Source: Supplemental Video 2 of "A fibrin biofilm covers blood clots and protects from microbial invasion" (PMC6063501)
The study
The authors study how fibrin, the protein polymer made from fibrinogen by thrombin, is arranged at the outer, air-exposed surface of blood clots, using clots from human blood, plasma and purified fibrinogen, and mouse models.

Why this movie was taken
It is part of the work on mechanism, in a cell-free system without other plasma components. A drop of purified human fibrinogen (1 mg/ml), spiked with Alexa Fluor 488-fibrinogen, was placed in a slide well, thrombin (0.5 U/ml) was added, and the drop was observed immediately by laser scanning confocal microscopy at its air-liquid interface (40x oil objective). Green reports labelled fibrinogen and the fibrin made from it. A single panel shows a 3D rendering of Z-stacks; printed axes give 210 x 210 µm in X and Y and 20 µm in Z. The printed clock runs from 1 to 3,600 s. The methods state one stack every 60 s; how this relates to the 364 movie frames is not stated.

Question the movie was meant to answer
After thrombin is added, where and when does labelled fibrin(ogen) appear in the imaged volume, including the air-liquid interface, and how does its arrangement change over time?

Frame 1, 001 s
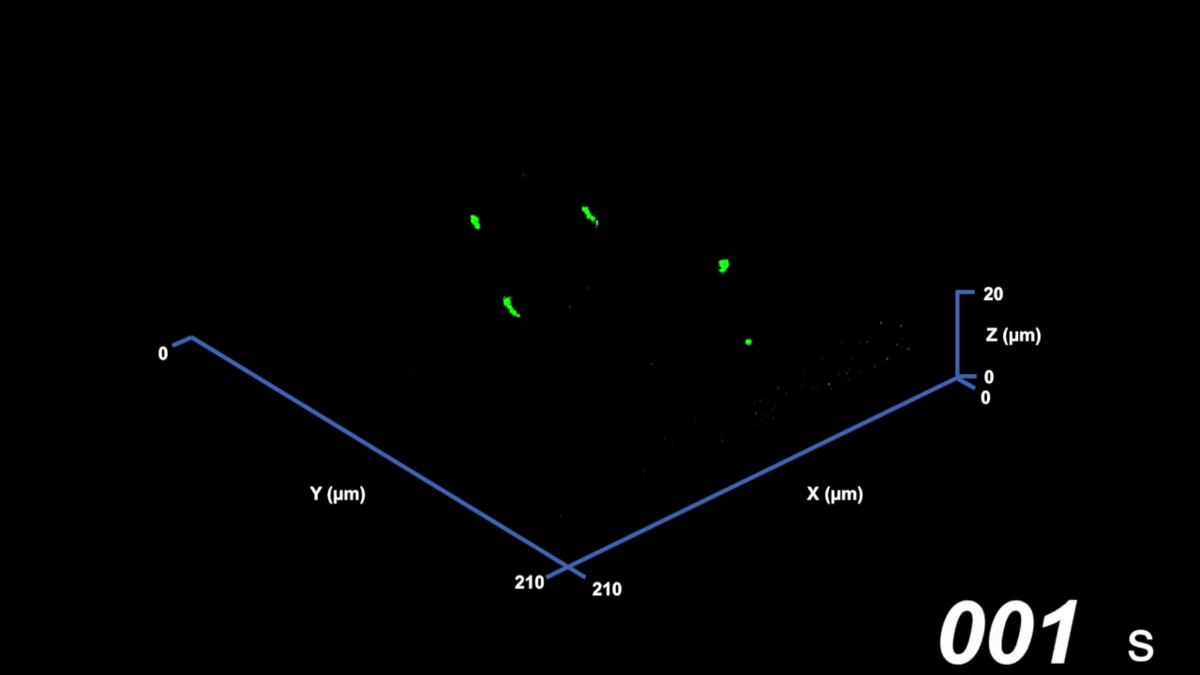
The drop holds only soluble fibrinogen, some of it carrying Alexa Fluor 488, and the thrombin just added; there are no cells, platelets or other plasma proteins. From other work, thrombin clips fibrinopeptides A and B from fibrinogen, exposing knobs that dock into holes on neighbouring molecules. The resulting monomers stack into half-staggered, two-stranded protofibrils, which bundle sideways into fibres and branch into a gel. Fibrinogen is also surface-active and adsorbs readily at air-water boundaries, so the interface could concentrate it and organise its polymer differently from the bulk. The experiment asks whether fibrin and an air surface alone can produce a distinct surface arrangement, and when.

At 1 s, fibrin has not visibly polymerised into a network: the volume is almost empty, with no fibres and no continuous layer at the interface. Unpolymerised fibrinogen must be present at 1 mg/ml, so its diffuse signal probably falls below the display threshold, and darkness here means no concentrated protein rather than no protein. Five bright, separate clumps, a few micrometres across and some elongated, are probably fibrinogen aggregates carried over from the stock or very early fibrin formed during mixing. Faint puncta along one side of the volume could be small aggregates or noise near threshold.

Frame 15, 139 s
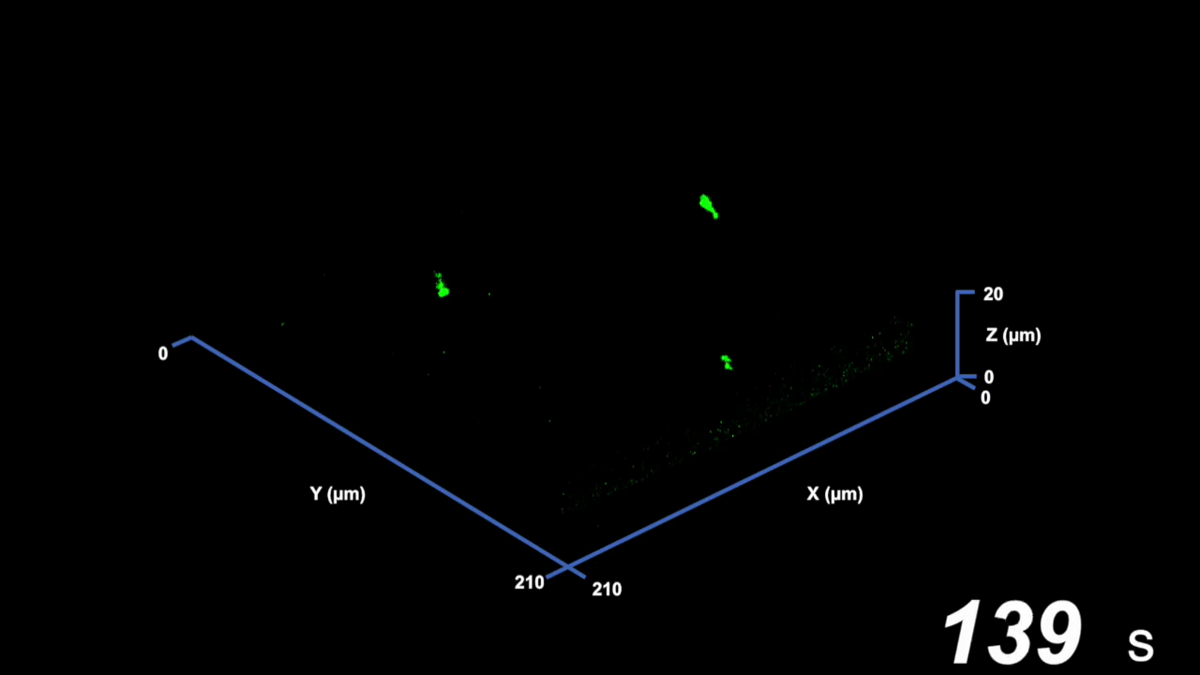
Fibrin still has not formed a visible network in this volume by 139 s: there are no fibres and no sheet at the interface. The bright clumps move and change orientation from one stack to the next, each by a different amount, and only three remain in view, which cannot be matched confidently to the original five. They therefore behave as loose particles in a still-fluid drop, probably carried by residual mixing or evaporation-driven flow, rather than as nodes of a gel.

This fits the lag phase known from other work, when thrombin is releasing fibrinopeptides and monomers are joining into protofibrils too thin and sparse to resolve. Puncta along one side of the volume are denser in the newest stack and stay in place while the clumps drift. They could be the first small fibrin assemblies, or a background rising just past threshold. The picture changes only about once a minute, so onset cannot be timed more finely.

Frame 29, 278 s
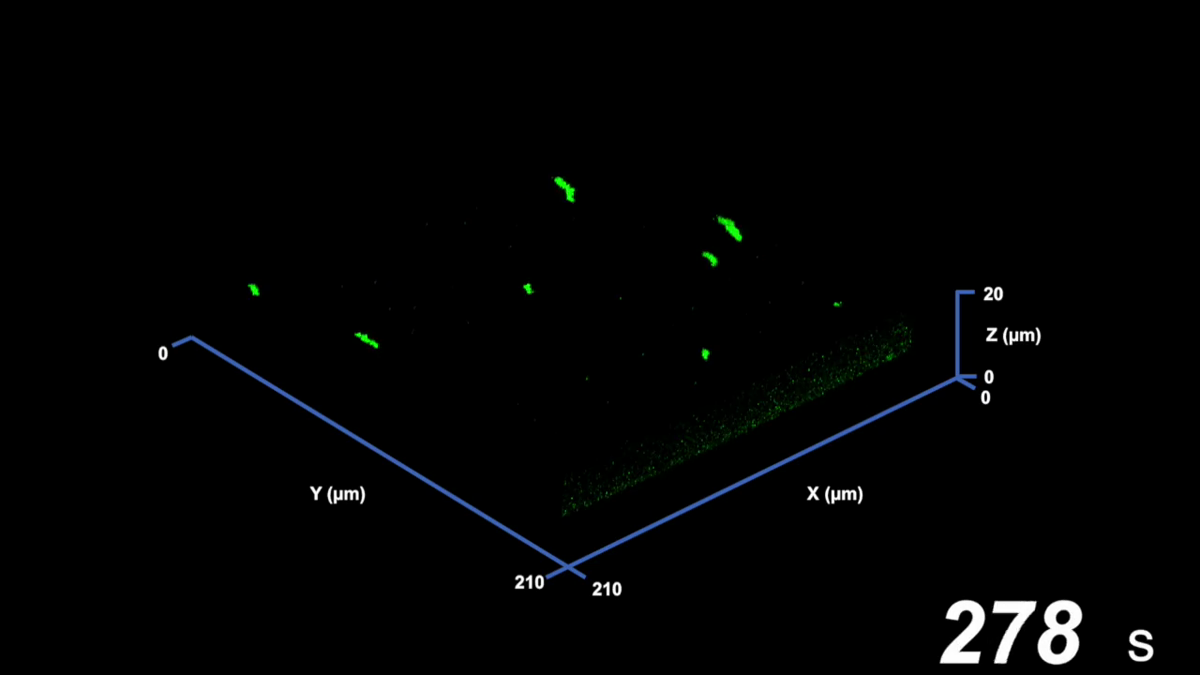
Fibrin(ogen) is now concentrating in a flat layer along one side of the volume. Signal there rises about fourfold over two new stacks, most along its lower edge, and sparse puncta fill in to a grainy band along the whole edge. A steady rise in a fixed place makes random noise unlikely. The neighbouring exposed side stays dark, so this is not simply labelled protein cut open wherever the volume ends. The layer is probably at the air-facing surface: in companion movies of this study, a sheet in the same position has a mesh behind it, and in one made from purified protein it tears and dissolves under tPA and plasminogen. Surface adsorption of fibrinogen and early thrombin-driven assembly would both feed it, and the signal cannot separate them.

Elsewhere, fibrin has formed no visible network. Bright clumps have increased from three to seven, plus a smaller one, but they still change position between stacks, so the drop remains fluid here. The extra clumps may have drifted in or grown from thrombin-generated fibrin. Several are elongated in similar directions, which could reflect flow or smearing by drift during the scan rather than fibre growth.

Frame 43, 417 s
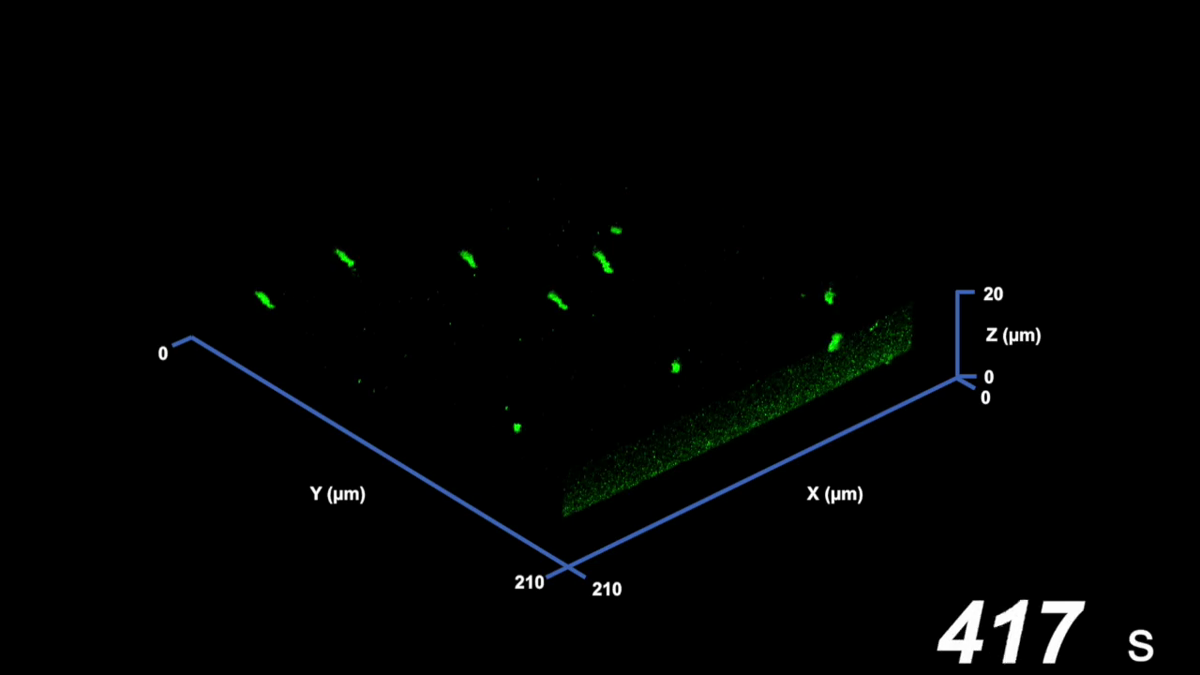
Fibrin(ogen) keeps building up in the layer on the same side: its signal roughly triples in two steps as new stacks arrive, from about a fifth to a quarter of its area filled toward nearly half. The lower part leads and the upper part follows, so the layer is filling in over its whole height rather than spreading into the drop. Its straight outer edge runs the full width of the volume. A surface layer fed by adsorbing fibrinogen and by thrombin-generated fibrin fits best, given that companion movies show a dissolvable sheet in this position. Unequal depth detection or slow movement of the surface into view could contribute to the uneven brightness. The grain shows no resolvable fibres.

Elsewhere, about ten bright clumps are visible, but they still rearrange between stacks, so no gel is holding them and they float in the liquid. Their number and size fluctuate, giving no clear evidence of growth by polymerisation.

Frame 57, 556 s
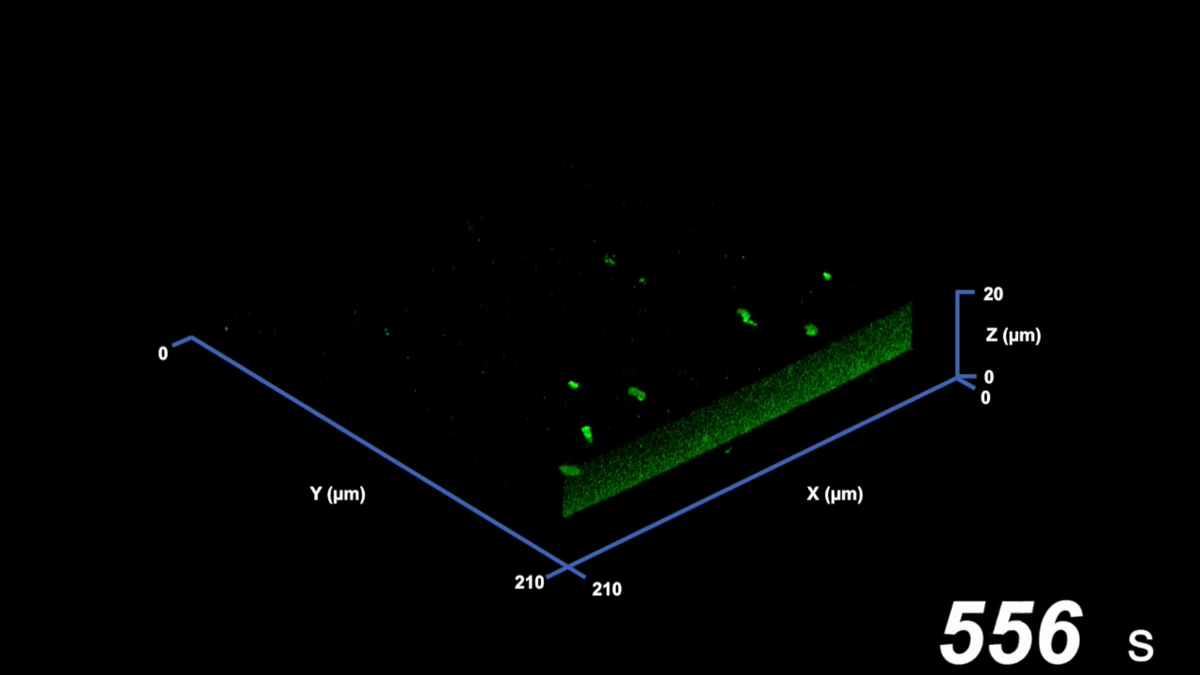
Fibrin(ogen) in the side layer has more than doubled its signal again in two steps, one per new stack, and the layer is now almost continuous along its length and height. Its upright ends show that it stands as a sheet on one side of the volume, so the rise reflects filling of the whole sheet rather than inward growth. A diffuse protein solution cut by the volume's boundary should also show on the neighbouring exposed side, which stays dark; that favours a real layer, probably at the air surface. Fibrinogen adsorption and thrombin-generated protofibrils are both plausible sources. No fibres are resolved in it.

Fibrin still holds nothing in place elsewhere: clumps keep changing position with each stack, so the liquid behind the layer has not set there. About nine remain, several dimmer and mostly nearer the layer, a distribution more likely due to drift than growth. So far labelled protein collects at one side without any network in the liquid.

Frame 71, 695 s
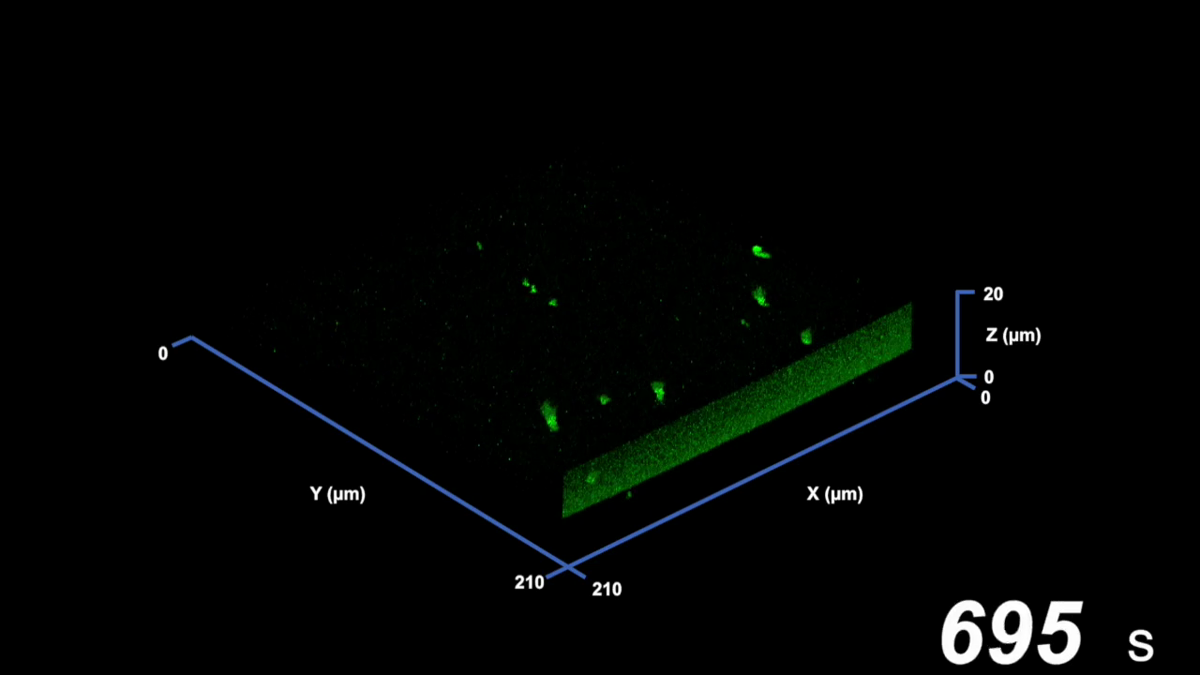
Fibrin(ogen) has now formed a continuous sheet on the banded side, filled from end to end. Most of this interval's gain comes in one step at about 625 s and little in the newest stack, so the sheet is completing its coverage; its lower half is still about twice as bright as its upper half. It appears before any fibres do in the liquid, which suits adsorption and assembly at the air surface better than growth from a bulk gel. No fibres are resolved in it, so whether it is fibrin polymer or dense adsorbed fibrinogen stays open.

Faint puncta have also become more numerous across the rest of the volume in the last two stacks. They may be small fibrin assemblies forming widely, or signal just crossing threshold.

The eight or so larger clumps still rearrange with each stack, so no gel holds them. From other work, this thrombin dose usually gels bulk fibrinogen within minutes; thrombin may be unevenly mixed, or thin early fibrin may be too weak and sparse to see or to hold them.

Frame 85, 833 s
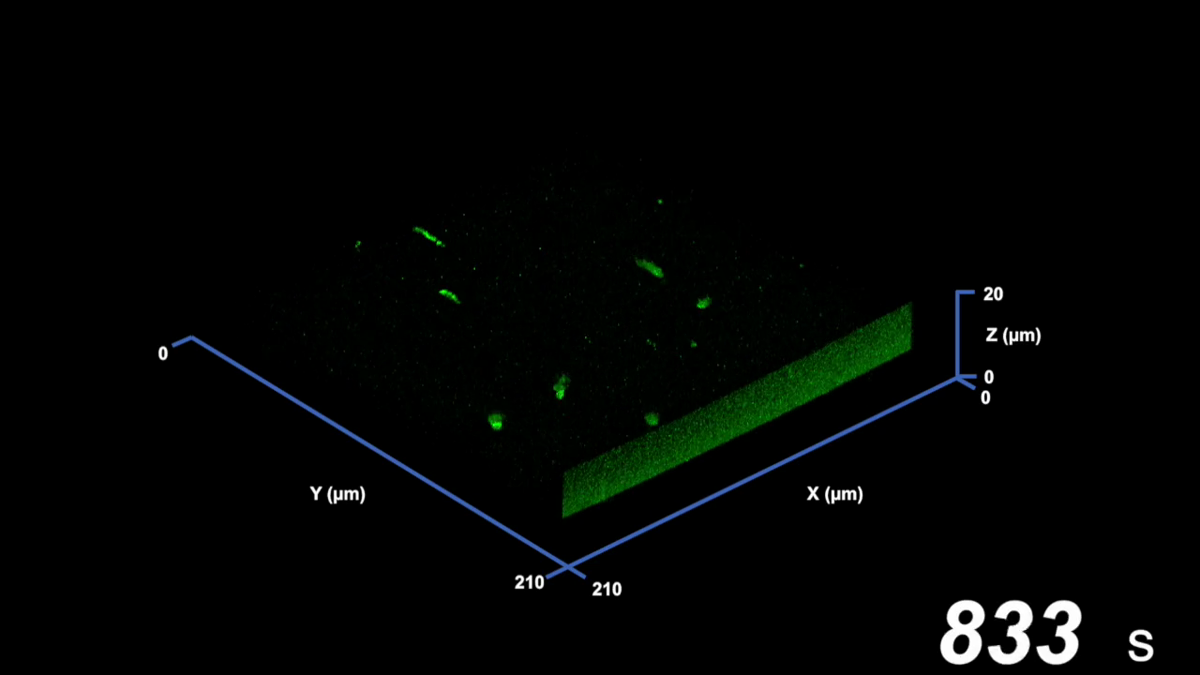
Fibrin(ogen) keeps adding to the continuous sheet on the banded side, though slowly: its signal rises about 6% over two new stacks, most in the dimmer upper part. It contains no resolved fibres, and the clump seen against it at 695 s is gone. No network has formed in the liquid behind it. Puncta there have not clearly increased, which weakens the earlier suggestion of small fibrin assemblies spreading through the drop.

About eight larger clumps remain mobile. Several in the half away from the sheet now look like rods or short arcs, while those near it stay compact. Smearing by drift during the scan is as likely as fibre growth, because the shapes do not persist from stack to stack.

Two small groups roughly keep their arrangement while shifting along the sheet and slightly away from it, by very roughly 10 µm. If these matches are right, a shared flow in the liquid is carrying them, and neither the sheet nor any gel has yet anchored them.

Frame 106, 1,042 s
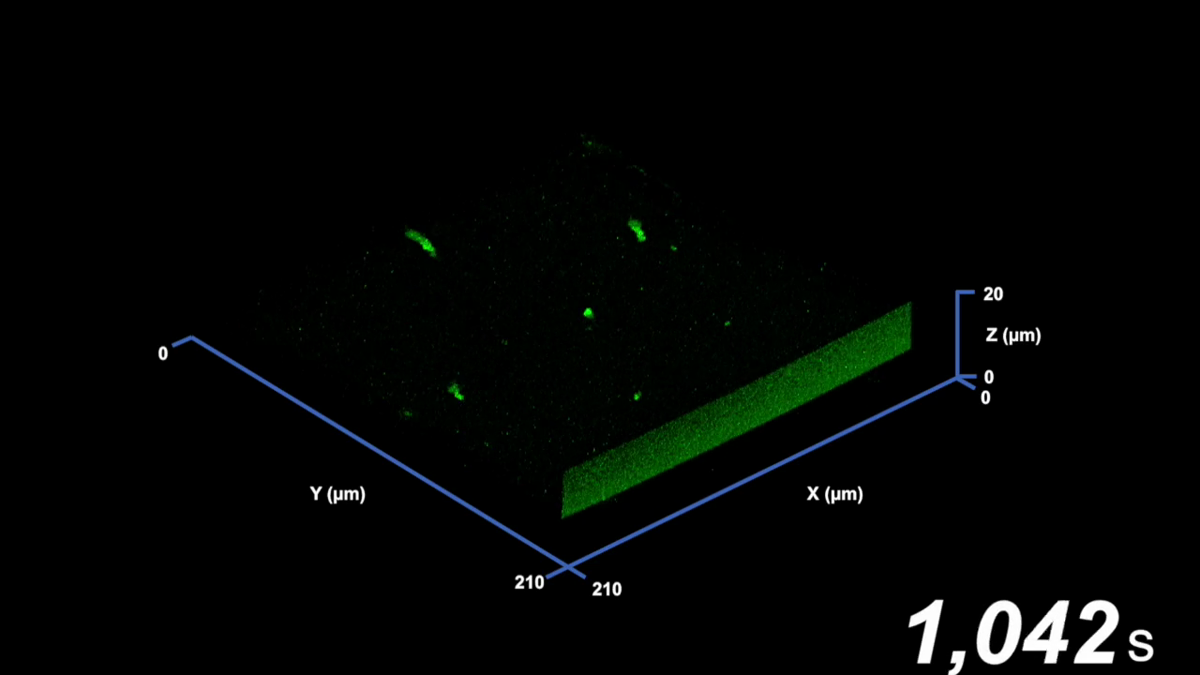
Fibrin(ogen) continues to accumulate in the side sheet, whose signal rises about 13% over three new stacks as the dimmer upper part fills in. No fibres are resolved in it. The liquid behind it has not set. Between the first two stacks, at least five large clumps shift in roughly the same direction, obliquely away from the sheet, by very roughly 15-35 µm. Some may continue into the third, although others leave view or cannot be matched. This strengthens the case for a shared flow in the drop, probably driven by evaporation or surface tension. The steps are unequal, which suits a fluid better than one rigid body. The sheet itself keeps its place, so it behaves differently from the moving liquid.

Many clumps remain elongated along a similar oblique line. Drift while the scan steps through depth could produce this, so it is weak evidence for fibres.

In the newest stack faint puncta appear at the far corner and along the far edges; they may be sparse fibrin(ogen) near threshold, but one stack cannot establish a trend.

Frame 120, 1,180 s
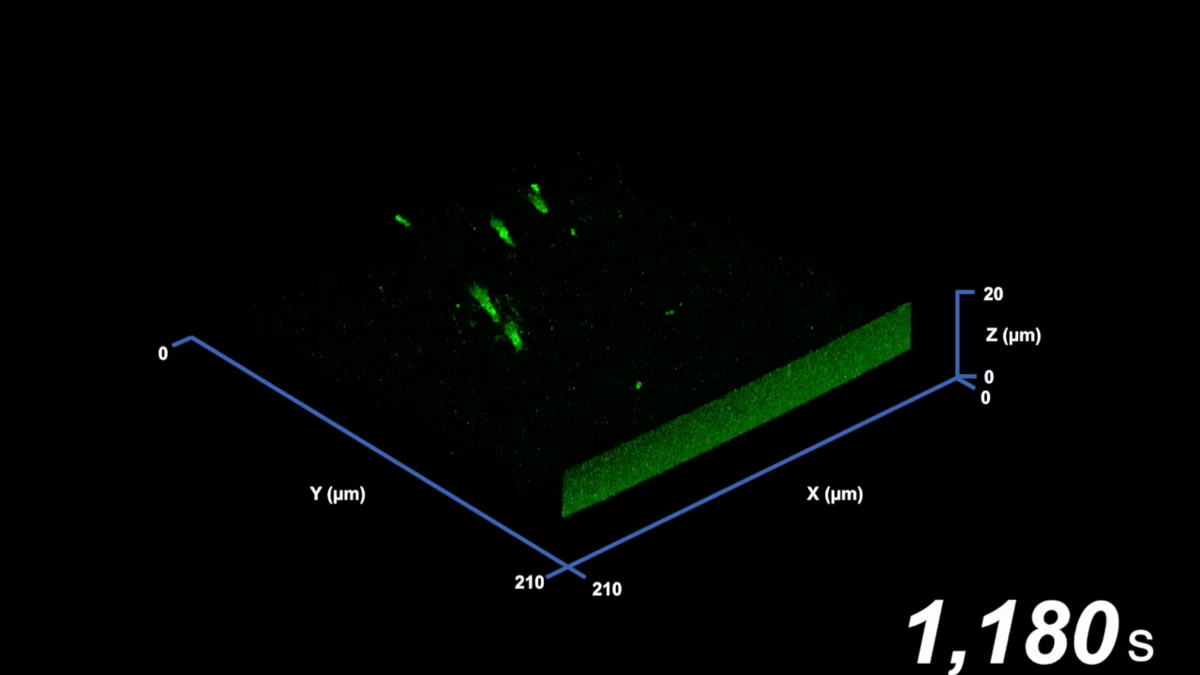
Fibrin has still not locked the liquid into a gel: its clumps remain mobile through two more stacks, at about 1,111 s and again by 1,180 s. In the first step, several plausible matches shift in the direction seen earlier, obliquely away from the sheet, by very roughly 15-25 µm. A close pair then moves on the same way and separates slightly, with faint specks around it. A shared flow behind the surface still fits best. The pair may be a loose fibrin(ogen) aggregate being pulled apart, or particles moving at different speeds.

The larger clumps now look longer, nearly parallel streaks. Steady drift while the scan steps through depth would tilt each image alike, so this is not good evidence of fibre growth.

The side sheet gains about another 8% in signal, with no fibres resolved, so labelled protein is still arriving at the surface while none is retained as a network behind it. The faint far-corner puncta persist through one stack, then mostly fade, giving no support for spreading assembly.

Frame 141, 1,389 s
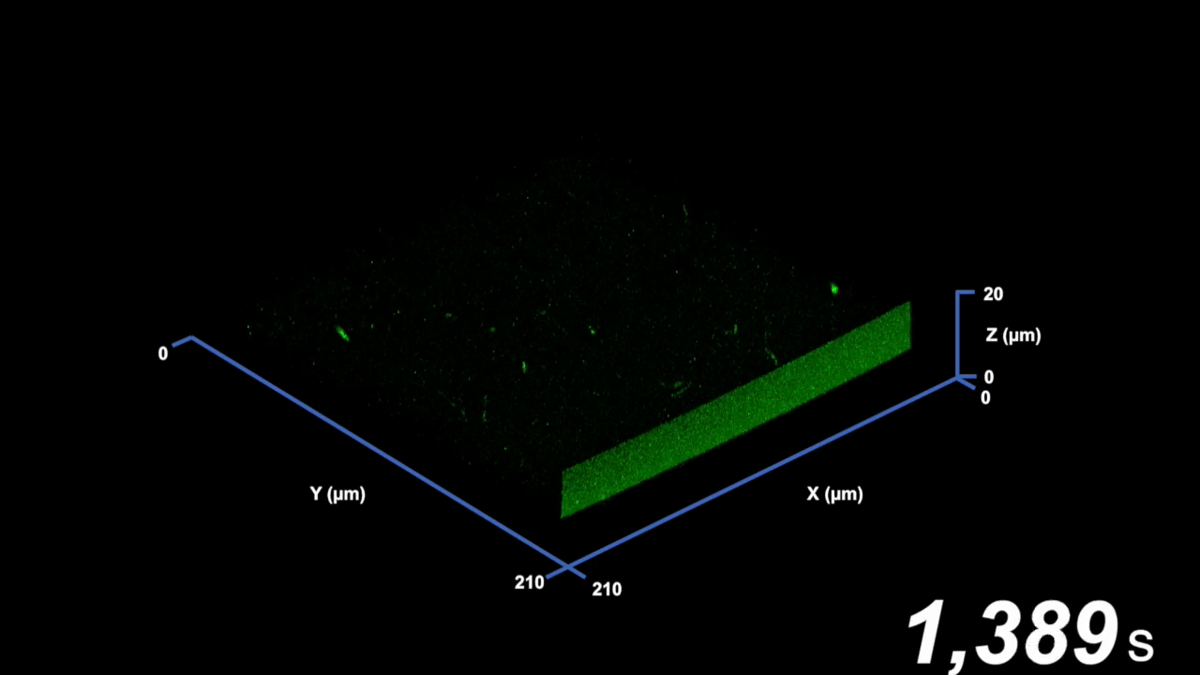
Fibrin(ogen) in the liquid still moves as loose aggregates, but thin threads now appear that may be the first fibrin strands seen here. The close pair moves away from the side sheet by roughly 20 and then 20-30 µm over two stacks, and by 1,389 s it is no longer recognisable, probably carried out of view. Its parts draw together and overlap on the way, which weakens my suggestion that they were being pulled apart.

Fine beaded lines fringe the pair. Those parallel to the drift could be small particles recorded repeatedly as the scan stepped through depth. Others point in different directions, which drift alone explains less well, so they could be short fibrin strands attached to the aggregate.

Faint short threads, some curved, appear near the side sheet by about 1,320 s and are more scattered across the volume by 1,389 s. They may be fibrin assembling or being swept in. They do not join into a network. The sheet itself brightens by about another 12% and becomes more even from bottom to top, so the surface layer is still being added to.

